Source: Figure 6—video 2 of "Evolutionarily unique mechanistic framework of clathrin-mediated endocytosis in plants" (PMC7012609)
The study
The authors use electron microscopy and live imaging of Arabidopsis thaliana to describe how clathrin-coated vesicles form at the plasma membrane and what happens to them afterwards inside the cell.

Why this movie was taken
It is part of the work on the vesicle coat after a vesicle has been cut from the plasma membrane. It shows epidermal cells of the hypocotyl (seedling stem) of 3-day-old dark-grown seedlings, with no drug treatment mentioned, by dual-channel TIRF microscopy, which lights only a shallow layer at the cell surface. The channels were recorded one after the other. Left panel: CLC2, a clathrin light chain and part of the coat (RFP-tagged, shown green). Middle: TPLATE, a proposed endocytic adaptor (GFP-tagged, shown magenta). Right: composite. In this line CLC2 marks small endocytic spots and larger early endosome/trans-Golgi structures. The box marks the one vesicle being followed. The printed clock runs from 0.0 to 9.5 s; the exact frame interval is unsure. Scale bar 1 µm.

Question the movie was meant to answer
How do the clathrin and TPLATE signals on a single vesicle behave over time once it has left the plasma membrane?

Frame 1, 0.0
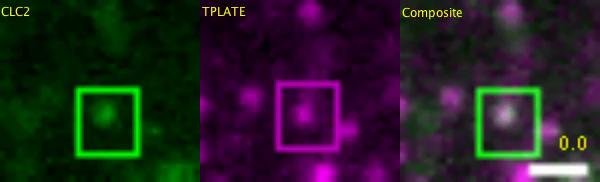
Epidermal cells of the seedling stem take up membrane and cargo by building clathrin-coated pits at the cell surface. Clathrin triskelia, each carrying light chains such as CLC2, assemble into a cage. TPLATE belongs to a plant adaptor complex proposed to link membrane and cargo to that cage; other work finds the complex reaching the membrane before clathrin (PMC7615741) and places TPLATE at the rim of the pit, outside the cage (PMC8691179). After scission, the coat must eventually come off so the vesicle can fuse with the early endosome/trans-Golgi network. In the animal and yeast picture, uncoating follows scission within seconds. Here the test is whether CLC2 and TPLATE leave a freed vesicle together, one before the other, or stay on as it travels.

At the start, the boxed structure carries both proteins: a compact, diffraction-limited CLC2 spot coincides with a TPLATE spot, as expected of a single coated pit or vesicle with its adaptor still bound. One frame cannot show whether it has already detached; only movement across the cell cortex would suggest that. Neighbouring spots are rich in TPLATE with less evident CLC2, probably other endocytic sites with different coat content, although the two tags' brightness cannot be compared directly. The broader, hazy CLC2 patches may be endosome/trans-Golgi bodies lying slightly deeper.

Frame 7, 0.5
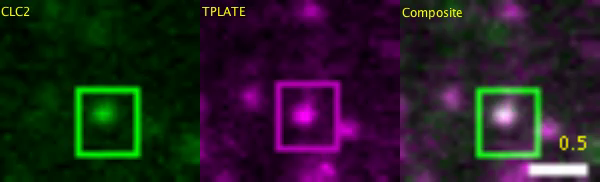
The boxed structure still carries clathrin and adaptor together and has not begun to uncoat. Its CLC2 and TPLATE signals both brighten within the half second, each by about half, and stay superimposed with almost no sideways movement. Neighbouring TPLATE spots change much less or dim, so a general rise in illumination is unlikely.

Two explanations fit: more coat and adaptor may have joined the structure, or the whole structure may have shifted slightly nearer the coverslip, where TIRF excitation is stronger. A depth change would lift both signals at once and by a similar factor, as seen, but a single step cannot exclude ordinary fluctuation. Lack of travel is what a pit still attached to the plasma membrane would show, but a freed vesicle briefly held at the cortex would look the same.

The neighbouring TPLATE spots beside the box hold their positions, as expected of membrane-anchored endocytic sites, while the hazy CLC2 patches change shape and intensity, which fits mobile endosome/trans-Golgi bodies drifting through the shallow lit layer.

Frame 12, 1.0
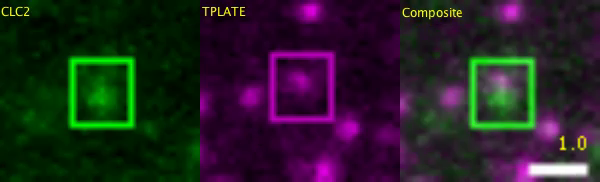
The vesicle has probably come free of the plasma membrane and is now moving through the cortex, still accompanied by both clathrin and TPLATE. Within half a second its TPLATE spot shifts by roughly 0.6 µm and its CLC2 spot by about 0.3 µm, in the same direction, while neighbouring TPLATE sites stay in place. The cell surface itself therefore did not drift.

The two proteins no longer overlap exactly, but this need not mean that the coat is coming apart. The channels were recorded in turn, so a moving vesicle would appear further along its path in the later one. The CLC2 spot has a lower peak and is broader, which motion blur could cause, but clathrin haze has also spread around it. Blur redistributes light rather than adding it, so a hazy clathrin body, perhaps an endosome/trans-Golgi structure, may be overlapping the vesicle.

TPLATE also dims, although its neighbours do not, which could mean the vesicle is moving deeper, blurring, or beginning to lose adaptor. A speed of roughly 0.6–1.2 µm/s, if the clock is right, would probably reflect cytoplasmic streaming or myosin-driven transport rather than slow diffusion.

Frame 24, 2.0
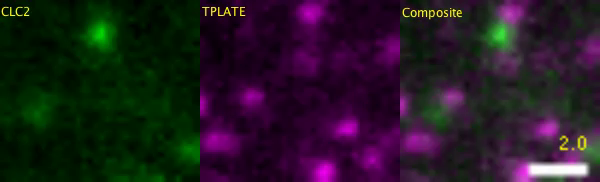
The vesicle probably pauses, then travels again, and its clathrin and adaptor signals diverge. At 1.5 s both proteins stay close to their 1.0 s positions, so the earlier movement was not sustained, yet TPLATE still sits more than a quarter of a micrometre ahead of the broad CLC2 signal. That gap is several times the width of a plant clathrin-coated vesicle, about 76 nm (PMC13176895). With so little movement between the two exposures, recording the channels in turn is a weak explanation; TPLATE may already be separating from the clathrin body, or two structures may lie side by side.

By 2.0 s the original site has lost both signals. A bright, compact CLC2 spot lies about 1.1 µm further along the earlier direction, with only a faint TPLATE spot about 0.5 µm behind it. If this is the same vesicle it averaged at least 2 µm/s, plausible for a fast transport run. Anchored TPLATE sites hold position and remain clear.

On that reading TPLATE may be leaving before clathrin: moving deeper would dim both proteins, yet CLC2 brightens. Motion blur could also weaken TPLATE. However, the box is gone, so the CLC2 spot could be a different body, such as a passing endosome. TPLATE led CLC2 at 1.0 s and now trails it, so sequential recording during steady forward movement cannot explain both offsets.

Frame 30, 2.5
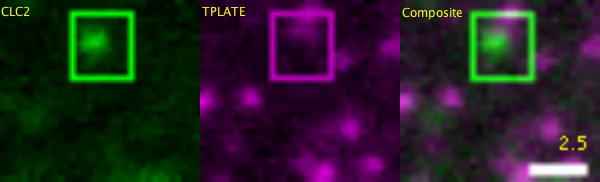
The vesicle still carries a clear clathrin signal but has little TPLATE that can be assigned to it. The box, back around the CLC2 spot, shows that the authors treat this as the same vesicle, making the passing-endosome alternative less likely, although it is their tracking choice rather than independent proof. In the same study's other movie of these two markers, large endosome/trans-Golgi bodies carry strong CLC2 without TPLATE, so missing adaptor alone cannot identify a freed vesicle. The vesicle has slowed, moving only about 0.2 µm and turning partly back on its path. Its CLC2 is as bright as before and only a little broader, so the cage shows no sign of loss.

The faint TPLATE that trailed it is gone from that position. What remains in the box is a weak haze about a quarter of a micrometre from the CLC2 spot, beside an anchored TPLATE site, so it may be residual adaptor or that neighbour's signal. Other anchored TPLATE sites stay visible, arguing against general bleaching. This favours adaptor loss while clathrin persists, but a faint new TPLATE spot just outside the box and the sequential recording leave misassignment possible.

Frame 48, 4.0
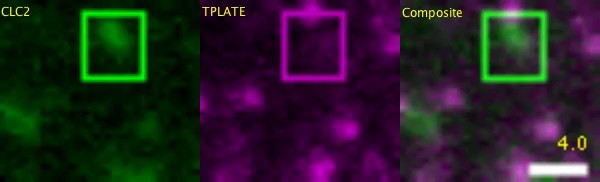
The vesicle keeps clathrin for at least another second after its TPLATE is no longer detectable, so the two proteins do not appear to leave together. From 2.5 to 3.5 s it is nearly stationary, perhaps tethered or held in the cortical cytoplasm. At 3.0 s its CLC2 spot is compact and bright while no TPLATE spot coincides with it. Because the vesicle is then well lit and hardly moving, sinking, motion blur and sequential recording are poor explanations for the missing adaptor.

The TPLATE haze I considered possible residual adaptor more likely belongs to the membrane site at the box's edge, which stays behind. A similar weak haze returns at 3.5 s, about a third of a micrometre from the CLC2 spot, and is gone again at 4.0 s. The faint TPLATE spot beside the box has also faded without following the vesicle.

By 4.0 s the vesicle has moved again, by about 0.3 µm, and its CLC2 is dimmer and elongated. Its total clathrin signal is down by roughly a third, more than blur alone should cause, so sinking or early clathrin loss must contribute; one frame cannot separate them.

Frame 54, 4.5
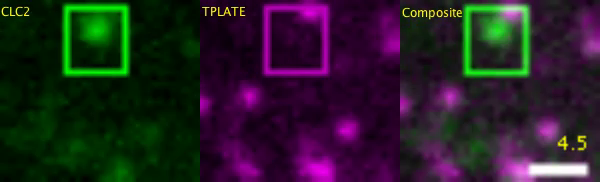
The vesicle still holds much of its clathrin, so the fading at 4.0 s was probably not the start of uncoating. Its CLC2 signal returns to a bright, compact spot within half a second. A cage that had begun to shed triskelia would not be expected to rebuild on a free vesicle, so the dimming more likely came from a brief dip away from the surface, where TIRF light is weaker, with some motion blur.

The vesicle has moved another 0.3 µm or so, but back the way it came: it ends only about 0.15 µm from where it was at 3.5 s. This is a to-and-fro excursion within a small patch of cortex rather than resumed travel, as expected of a loosely tethered vesicle or one caged by crowded cytoplasm. No TPLATE spot appears under the brightened CLC2. Had both proteins merely been hidden by depth or blur, the adaptor should have reappeared too, so this strengthens the case that TPLATE left first, at least down to the detection limit. The TPLATE site at the box's edge keeps its position through the vesicle's excursion and return, supporting its assignment to a separate, membrane-anchored site.

Elsewhere, a hazy CLC2 body disappears, probably a mobile endosome/trans-Golgi structure leaving the lit layer.

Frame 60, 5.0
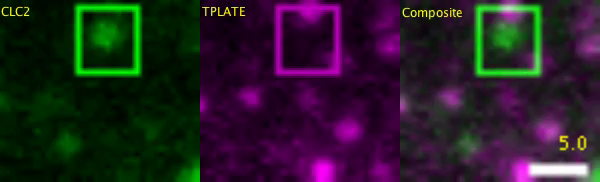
The vesicle keeps jittering within one small patch of cortex with its clathrin still on and no detectable adaptor. It moves only about 0.2 µm in this half second and is still only about 0.2 µm from where it was at 2.5 s, as expected of loose tethering or crowded cytoplasm rather than steady transport. Its CLC2 spot becomes dimmer and less compact. Coat loss could cause that, but its signal dropped similarly at 4.0 s and then recovered, so a small change in depth or motion is at least as likely. Only sustained fading would point to uncoating.

The TPLATE site near the box's edge stays almost in place about 0.4 µm from the vesicle. A faint TPLATE signal inside the box lies more than half a micrometre from the CLC2 spot, too far to count as adaptor on this vesicle. It lies close to the weak spot seen beside the box between 2.5 and 3.5 s, so it is probably the same faint, flickering endocytic site, now enclosed because the box has moved.

Elsewhere, a small CLC2 spot without clear TPLATE and a brighter CLC2 body appear, perhaps another clathrin-carrying vesicle and an endosome/trans-Golgi structure entering the lit layer.

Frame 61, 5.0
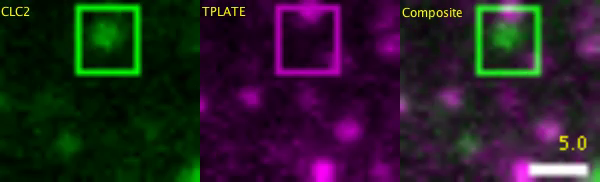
The vesicle shows no change here: the printed clock still reads 5.0 s, and both the CLC2 and TPLATE patterns match the previous frame down to their background grain, so this is almost certainly the same exposure repeated. It adds no biological time, and the vesicle's apparent stillness should not be read as another pause or tethering.

For the same reason, the unchanged CLC2 signal is not independent evidence that clathrin stays on, and the continued absence of a coincident TPLATE spot does not lengthen the adaptor-free period. The state remains as described at 5.0 s: a vesicle with a somewhat dim, broad clathrin signal and no detectable adaptor of its own. Whether that dimming is a brief change in depth or the start of uncoating must wait for the next new exposure.

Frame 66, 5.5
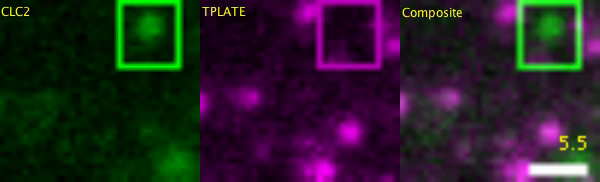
The vesicle makes a fast run out of the patch where it had been confined and takes its clathrin coat with it: CLC2 moves about 0.8 µm in half a second, several times further than in the previous step. At roughly 1.6 µm/s, if the clock is right, this is probably myosin-driven transport or cytoplasmic streaming, since anchored TPLATE sites hardly move.

CLC2 stays about as bright as at 5.0 s and looks slightly more compact, so the earlier dimming has not continued into progressive coat loss. A small depth change still fits, though partial loss of clathrin cannot be ruled out.

No TPLATE spot coincides with the vesicle at its new position. The TPLATE site beside its former patch stays behind, as does the faint signal noted inside the box at 5.0 s, as expected of a separate weak site. Elsewhere, the small CLC2-only spot vanishes, perhaps by leaving the lit layer or uncoating, while the larger CLC2 body shifts, as a mobile endosome/trans-Golgi structure would.

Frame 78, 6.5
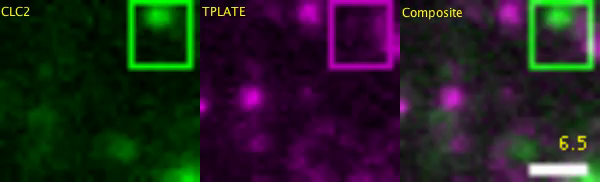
The vesicle pauses after its fast run and keeps its clathrin coat. It barely moves between 5.5 and 6.0 s, then drifts about 0.25 µm by 6.5 s, while CLC2 recovers to a brighter, tighter spot. This is the second recovery after a dimming, so the fade at 5.0 s was probably a change in depth or motion rather than triskelia coming off. Even when CLC2 is well lit and nearly still at 6.0 s, no TPLATE coincides with it. Clathrin has therefore outlasted detectable adaptor by roughly 3.5 s since 3.0 s. The TPLATE haze at the box's edge lies about 0.4 µm away and probably belongs to the neighbouring site.

Two other TPLATE sites disappear by 6.5 s, so not every site I called anchored stays put. One first dims and shifts about 0.3 µm; a faint CLC2 spot sat on it in most exposures up to 5.5 s, and only a trace of CLC2 remains at the shifted position. Movement followed by loss is what a departing coated vesicle would show. The other vanishes without moving, so adaptor release and departure are equally possible. Another TPLATE site brightens, arguing against bleaching.

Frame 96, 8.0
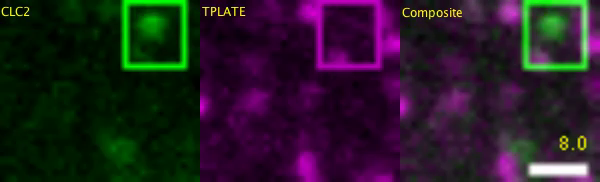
The vesicle stops making headway and jitters within a small patch of cortex, with its clathrin still on. It moves about 0.2 µm in each half second, but the step to 8.0 s largely reverses the one before. Confined motion of this kind probably reflects loose tethering or crowded cytoplasm rather than a directed motor run.

CLC2 dims and elongates at 7.0 s, becomes bright and compact at 7.5 s, then softens again, a third recovery that argues against steady uncoating up to 7.5 s. No TPLATE coincides with it at any point, even at 7.5 s, so clathrin has outlasted detectable adaptor by about 5 s. A weak TPLATE signal with a trace of CLC2 brightens in the box at 8.0 s, more than 0.5 µm from the vesicle. It lies where faint TPLATE has come and gone since 2.5 s, so it is probably a separate, weak endocytic site fixed at the membrane.

Elsewhere, a stable TPLATE site abruptly becomes dim and diffuse by 7.5 s, possibly adaptor release or vesicle departure. Another TPLATE site appears at 7.0 s and persists, about 0.3 µm from the bright site lost by 6.5 s, so probably a new site.

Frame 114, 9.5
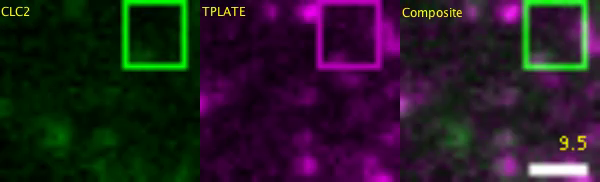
The vesicle loses its visible clathrin, either because the cage comes apart or because the vesicle leaves the lit layer. CLC2 had been weakening since 7.5 s; at 8.5 s it is still a clear though slightly ragged spot, almost unmoved and no dimmer than in the earlier dips. The steep drop comes next: by 9.0 s only a faint trace remains there, and by 9.5 s none. Unlike the earlier dimmings, this one does not recover. Other CLC2 bodies also dim at 9.0 s, but CLC2 structures are visible elsewhere at 9.5 s, and TPLATE sites beside the box stay bright, so bleaching or lost focus is unlikely.

Without a membrane or cargo marker, uncoating and sinking look the same, and fusion with an endosome is not shown. Only the 9.0 and 9.5 s exposures show the fade, so a longer dip away from the surface also remains possible. TPLATE never returns to the vesicle, so clathrin outlasts detectable adaptor by about 5.5 s. The vesicle has travelled with clathrin but without detectable adaptor, rather than uncoating completely right after scission; whether its cage came off at the end is not shown.

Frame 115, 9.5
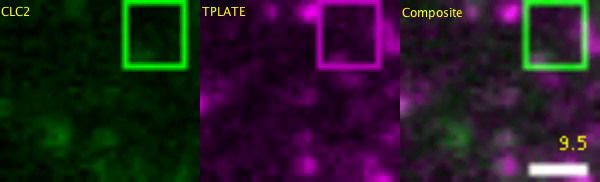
The vesicle shows nothing new: the clock still reads 9.5 s, and the CLC2 and TPLATE patterns match the previous frame down to the background grain, so this is almost certainly the same exposure repeated. The missing clathrin signal is therefore not a second confirmation of its loss.

Scission is inferred from the onset of travel, since no membrane marker shows it. What stands is that this one vesicle, if followed correctly, probably moved through the cortex for several seconds with clathrin but no detectable adaptor, which argues against immediate, complete uncoating.

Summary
Plant cells build a clathrin cage and recruit adaptors at the plasma membrane; the freed vesicle must later lose its coat before fusing with an endosome. From 0.0 to 0.5 s the tracked structure carries CLC2 and TPLATE exactly together and stays put, like an attached pit or a vesicle not yet moving. At 1.0 and 1.5 s both have shifted, but TPLATE sits more than a quarter of a micrometre from a broad CLC2 signal. By 2.0 s CLC2 lies about 1.4 µm from the start, so scission has probably occurred, though it is inferred from travel. TPLATE is only a faint spot trailing behind at 2.0 s and is undetectable on the vesicle by 3.0 s. The clathrin-bearing vesicle jitters within a patch about 0.4 µm across until 5.0 s, runs about 0.8 µm by 5.5 s, then jitters in a second patch of similar size until 8.5 s. Its CLC2 dims and recovers three times, weakens again after 7.5 s, nearly vanishes at 9.0 s and is gone at 9.5 s. That last loss could be uncoating or departure from the lit layer.

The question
Partly answered. If one vesicle was followed throughout, TPLATE is lost first, between about 1.5 and 3.0 s, while CLC2 stays until at least 8.5 s. Clathrin therefore outlasts detectable adaptor by about 5.5 s. The strongest frames are 3.0, 6.0 and 7.5 s, where CLC2 is bright and no TPLATE coincides, and at 3.0 and 6.0 s the vesicle hardly moves; blur, depth or sequential recording cannot easily explain that. This argues against immediate, complete uncoating after scission. Less certain are the moment of scission, the meaning of the fade at 9.0–9.5 s, and the vesicle's identity: the box is absent at the 1.1 µm jump to 2.0 s, and in the companion movie of the same two markers endosome/trans-Golgi bodies also carry strong CLC2 without TPLATE. One vesicle cannot show how general this is, but later work found TPLATE leaving before CLC2 in most of 258 departure traces, with TPLATE outside the cage, where early release would be easy (PMC8691179).

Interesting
1. CLC2 stays as bright at 2.0 s as at 0.5 s and is brighter at 3.0 s, although a vesicle leaving the membrane should dim in TIRF, and clathrin haze spreads around it at 1.0–1.5 s. The vesicle may have moved into stronger illumination, joined other clathrin, or been confused with another body. Low confidence; simultaneous, faster two-channel imaging with photoconverted clathrin would help.

2. The vesicle alternates confinement with jumps: about 1.1 µm between 1.5 and 2.0 s (about 2 µm/s, if it is the same vesicle) and 0.8 µm between 5.0 and 5.5 s (about 1.6 µm/s), if the clock is right, while most TPLATE sites stay put. This suggests intermittent myosin transport or streaming, with tethering between. The motion after 2.5 s is fairly certain, its cause is not. Image actin alongside, and compare tracks after actin depolymerisation or in myosin mutants.

3. Several persistent TPLATE sites show little CLC2, and some later disappear, for example between 5.0 and 6.5 s; one of these carried faint CLC2 and shifted about 0.3 µm before vanishing, perhaps a second departing vesicle. The others might be early, stalled or clathrin-poor endocytic sites. Moderate confidence in the pattern, low in its meaning, because the tags differ in brightness and endogenous clathrin may be unlabelled. Swapping the tags, in complemented mutants, and measuring both proteins over many site lifetimes would test this.

